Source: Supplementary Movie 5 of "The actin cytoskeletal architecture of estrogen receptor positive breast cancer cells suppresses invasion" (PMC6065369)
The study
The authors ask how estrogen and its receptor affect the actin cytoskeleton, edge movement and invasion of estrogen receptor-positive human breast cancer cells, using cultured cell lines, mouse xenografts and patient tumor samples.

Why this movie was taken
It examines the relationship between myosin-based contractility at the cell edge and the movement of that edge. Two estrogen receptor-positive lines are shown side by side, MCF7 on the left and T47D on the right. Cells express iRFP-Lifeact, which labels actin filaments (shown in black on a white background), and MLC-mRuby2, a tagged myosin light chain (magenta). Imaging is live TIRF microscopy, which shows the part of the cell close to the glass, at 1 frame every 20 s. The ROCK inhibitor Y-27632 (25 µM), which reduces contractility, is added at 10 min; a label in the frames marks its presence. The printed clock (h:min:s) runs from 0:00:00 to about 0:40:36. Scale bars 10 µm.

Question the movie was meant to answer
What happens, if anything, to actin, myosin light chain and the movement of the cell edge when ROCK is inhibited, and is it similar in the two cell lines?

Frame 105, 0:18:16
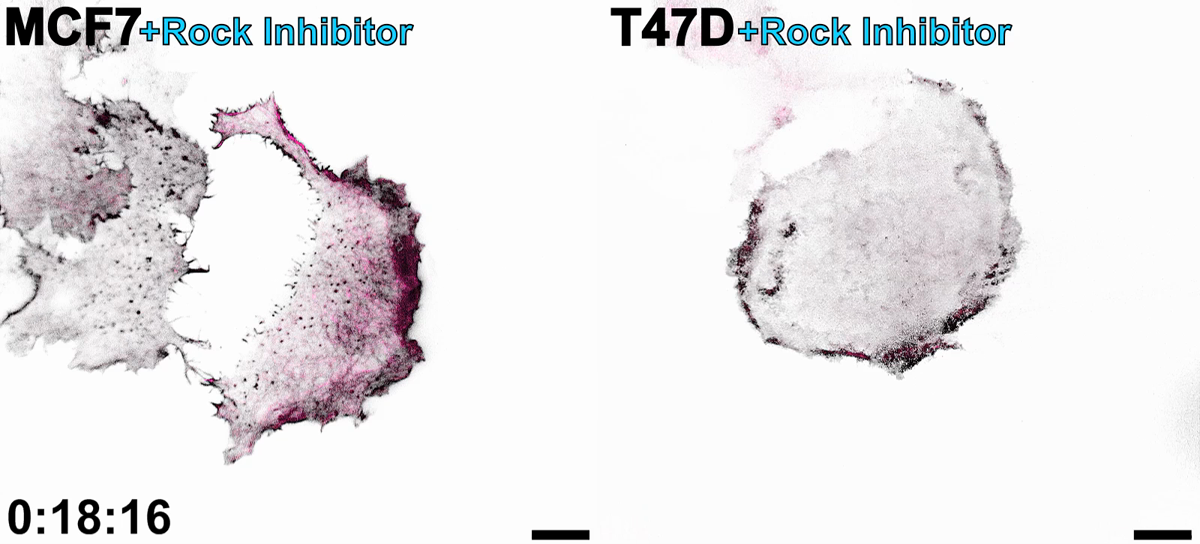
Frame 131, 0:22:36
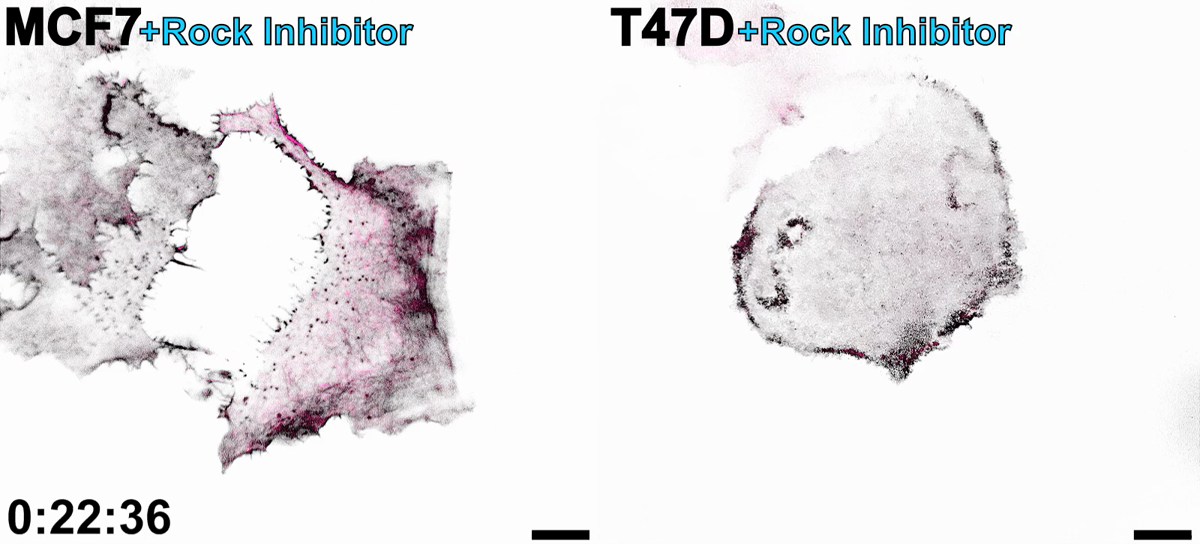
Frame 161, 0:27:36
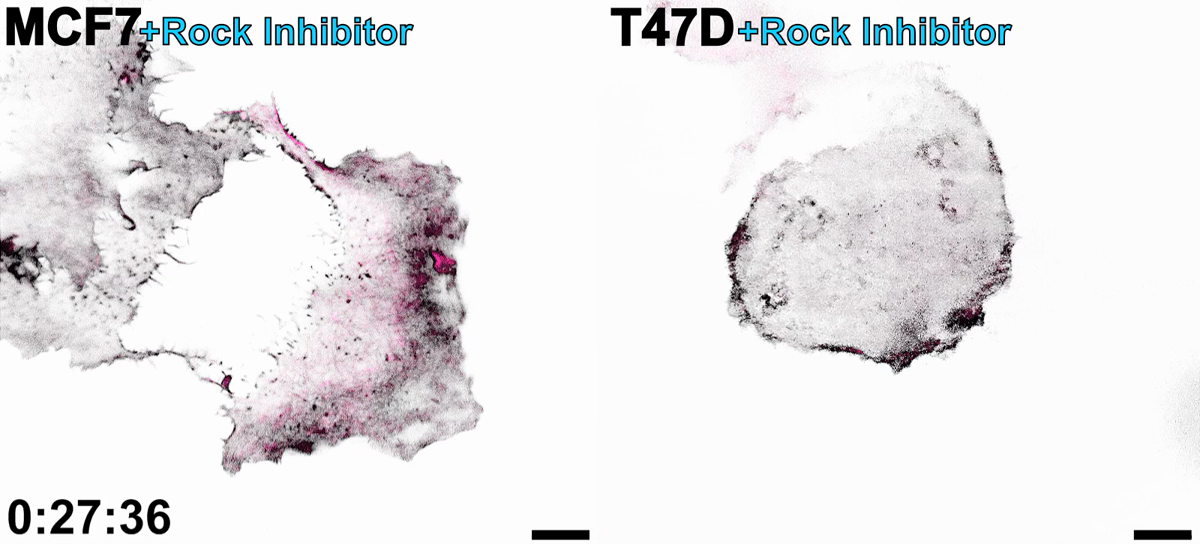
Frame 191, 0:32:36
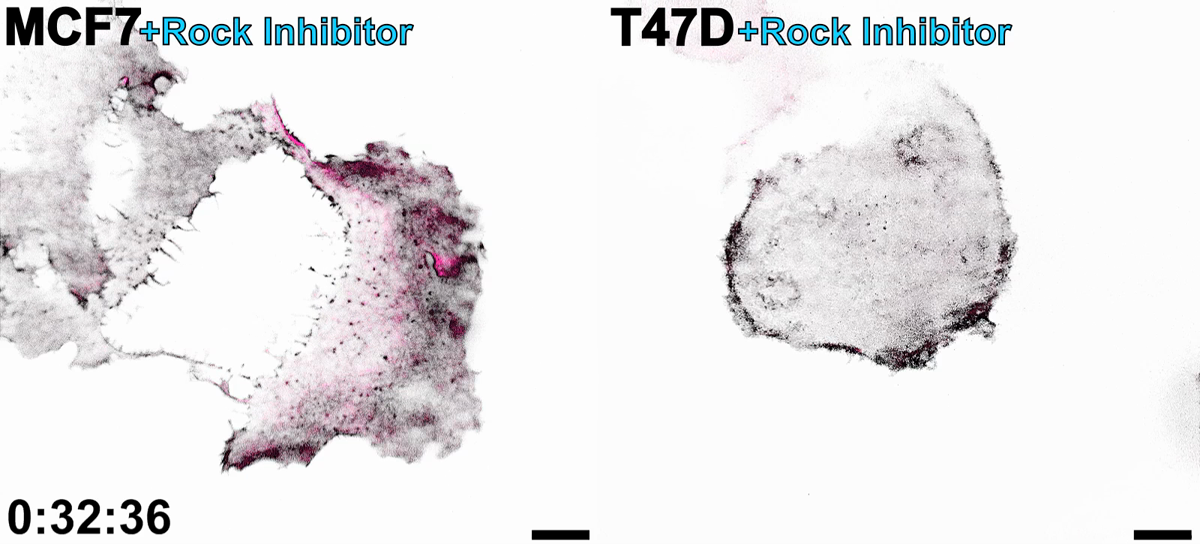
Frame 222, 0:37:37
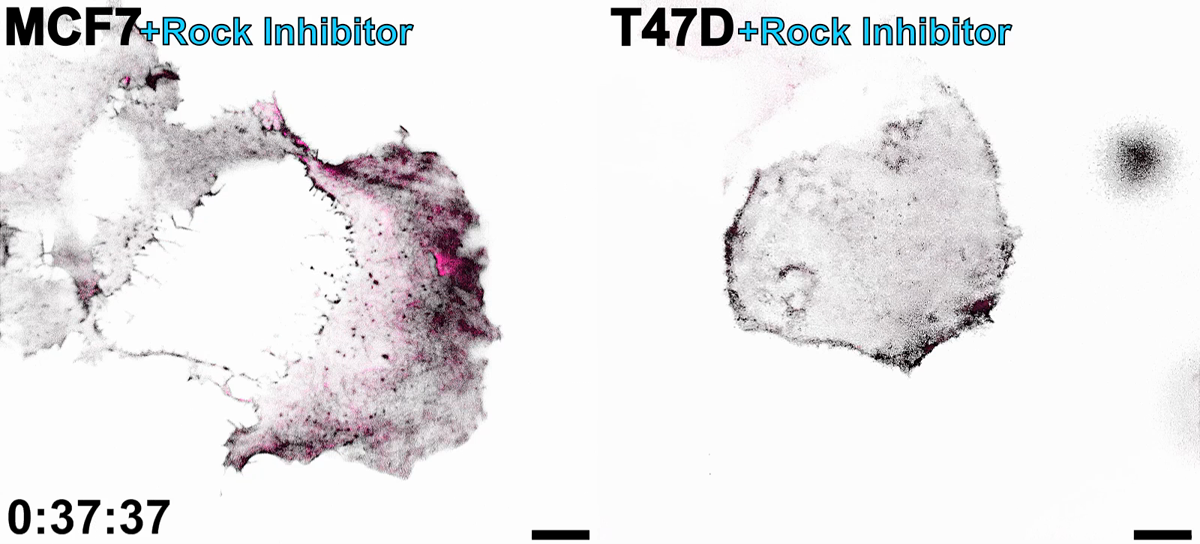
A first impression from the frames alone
The T47D ring repeatedly dissolves and re-forms near one site, possibly as a slow local oscillator. Seen: an arc at about 18-22 min becomes a compact punctate cluster by 27:36, re-expands as a ring at 30-32.5 min, fades by about 34.5 min, reappears at about 36 min, expands to about 8 by 11 µm and breaks into beads by 40 min. Inference: the interval between compact states, about 8-9 min, and the repeated location suggest an excitable actin network seeded by a persistent local cue such as an adhesion, a membrane domain or local topography, rather than waves starting at random. Fewer than three cycles are visible, so periodicity is tentative.

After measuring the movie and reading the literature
Actin ring renews itself and drifts inward
In one breast cancer cell treated with a drug that relaxes its contractile machinery, a ring of actin on the underside faded and regrew twice, but it never went out completely and the last ring lay several micrometres further in, so it looks more like an ordinary travelling actin wave than a clock fixed to one spot.

Cause is not tested here: the movie has no marker for signalling or adhesion, and only one T47D cell. What follows concerns one site and two transitions.

When ROCK is inhibited, this cell's contractile rim bundles dissolve and actin rings appear in its TIRF image. The first reader saw one ring vanish and return near one place and suggested a slow oscillator held by a local cue. The changes of form are real: arc, compact beaded cluster, opening ring, faint phase, larger ring, beads. Active area peaks at 22 µm² near 21 min, dips to about 14, recovers to about 20, dips to about 10-12 near 34.5 min and ends at 35.

Two parts of the description fail. The ring never disappears: no image after f111 is without activity there, and the site is one connected object at five of five thresholds. Both transitions, two of two, trace back without a break, even with the static left rim cropped away. And the last ring is not in the same place: its overlap with earlier rings is 0.02-0.15, mostly below 0.1 for the second ring, and the centre has moved about 6 µm inward after drift correction. A wave restarting from its own remnants needs no fixed cue.

Several results go against this reading. The compact cluster does overlap the first arc (0.40). A small isolated patch appeared twice at nearly the same spot before the large ring reached it, a weak hint of local seeding. Another of the cell's three active zones, at upper left, does go dark and has 9-11 isolated births, so continuous renewal is not a rule even within this cell. The autocorrelation shows no period, but simulation shows the 23-minute record would detect a moderate rhythm less than half the time.

In Movie 9, one MCF7 cell forms shifting clusters and a ring largely before the inhibitor, so the drug is not shown to be the cause; Movie 8 has no renewing ring. The paper prints these T47D rings in Fig. 3a without describing them; Fig. 5f and Supplementary Figs. 5f and 6c do not measure rings.

Expanding basal rosettes in breast cancer cells, more frequent waves under blebbistatin, dorsal ruffles re-firing at one position and wave-like rings under PAK inhibition are already published. What is left is one further example in a different cell line and drug. A longer recording of many cells with PIP3 and paxillin markers would separate remnants from fixed seeds.

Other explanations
(a) Persistent local cue pacing the network, about 18%. FOR: activity stays in a zone 10-13 µm across; 717 pixels have two episodes, 142 three, 7 four; the twice-seen patch and first-cycle overlap above. AGAINST: late ring about 4 µm from the previous, overlap 0.02-0.07, no quiet state needing a restart. (b) Podosome-like rosette: a subtype of the preferred reading that these labels cannot separate; beaded rims fit. Counted within the 65%. (c) Circular dorsal ruffle partly seen in TIRF, about 10%. FOR: these breathe and re-fire. AGAINST: sharp TIRF rim. (d) Membrane lifting or focus, about 7%: holes are dim in both channels, so lifting may contribute, but focus cannot give expanding rims at unsynchronised zones (peaks at about 21, 23 and 31 min).

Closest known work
Nearest: PMC4370635 (opened): in MDA-MB-231 breast cancer cells, basal cortactin rosettes expand outward as waves and disassemble within minutes, by TIRF. Same class; trigger there is ARF6/EGF/Rac1, in a different line. Left as new: only that such a ring was seen in one T47D cell on ROCK inhibitor, renewing twice with inward displacement.
PMC3206032 (opened): ventral F-actin waves with integrins; blebbistatin raised wave frequency. Same direction as lower contractility, different drug and cells.
PMC4289068 (opened): dorsal ruffles re-appear periodically at one position, breathe and spiral; typical 6 min period on disk-like cells. Fibroblasts, dorsal.
PMC12273633 (opened): PAK inhibition gives wave-like rings of podosome-like puncta in fibroblasts.
PMC5765046 (abstract only): podosome rosettes arise by fission of older ones. PMC5481797 (abstract only): bistable fronts in dorsal ruffles.

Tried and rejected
First box measure included the moving cell edge and hid the cycle; replaced by an eroded-mask local-contrast measure. Frame duplication checked: no invented cycle. Drift opposes the ring's motion. Periodicity test came out negative, and its positive control shows it is weak for moderate rhythms. Remnant rule tested at the other two zones: fails at upper left, mixed at upper right, so not claimed for the cell. Circle fits are approximate because the late ring is two-lobed. ROCK dependence dropped as a claim: one MCF7 cell shows similar structures before the drug.

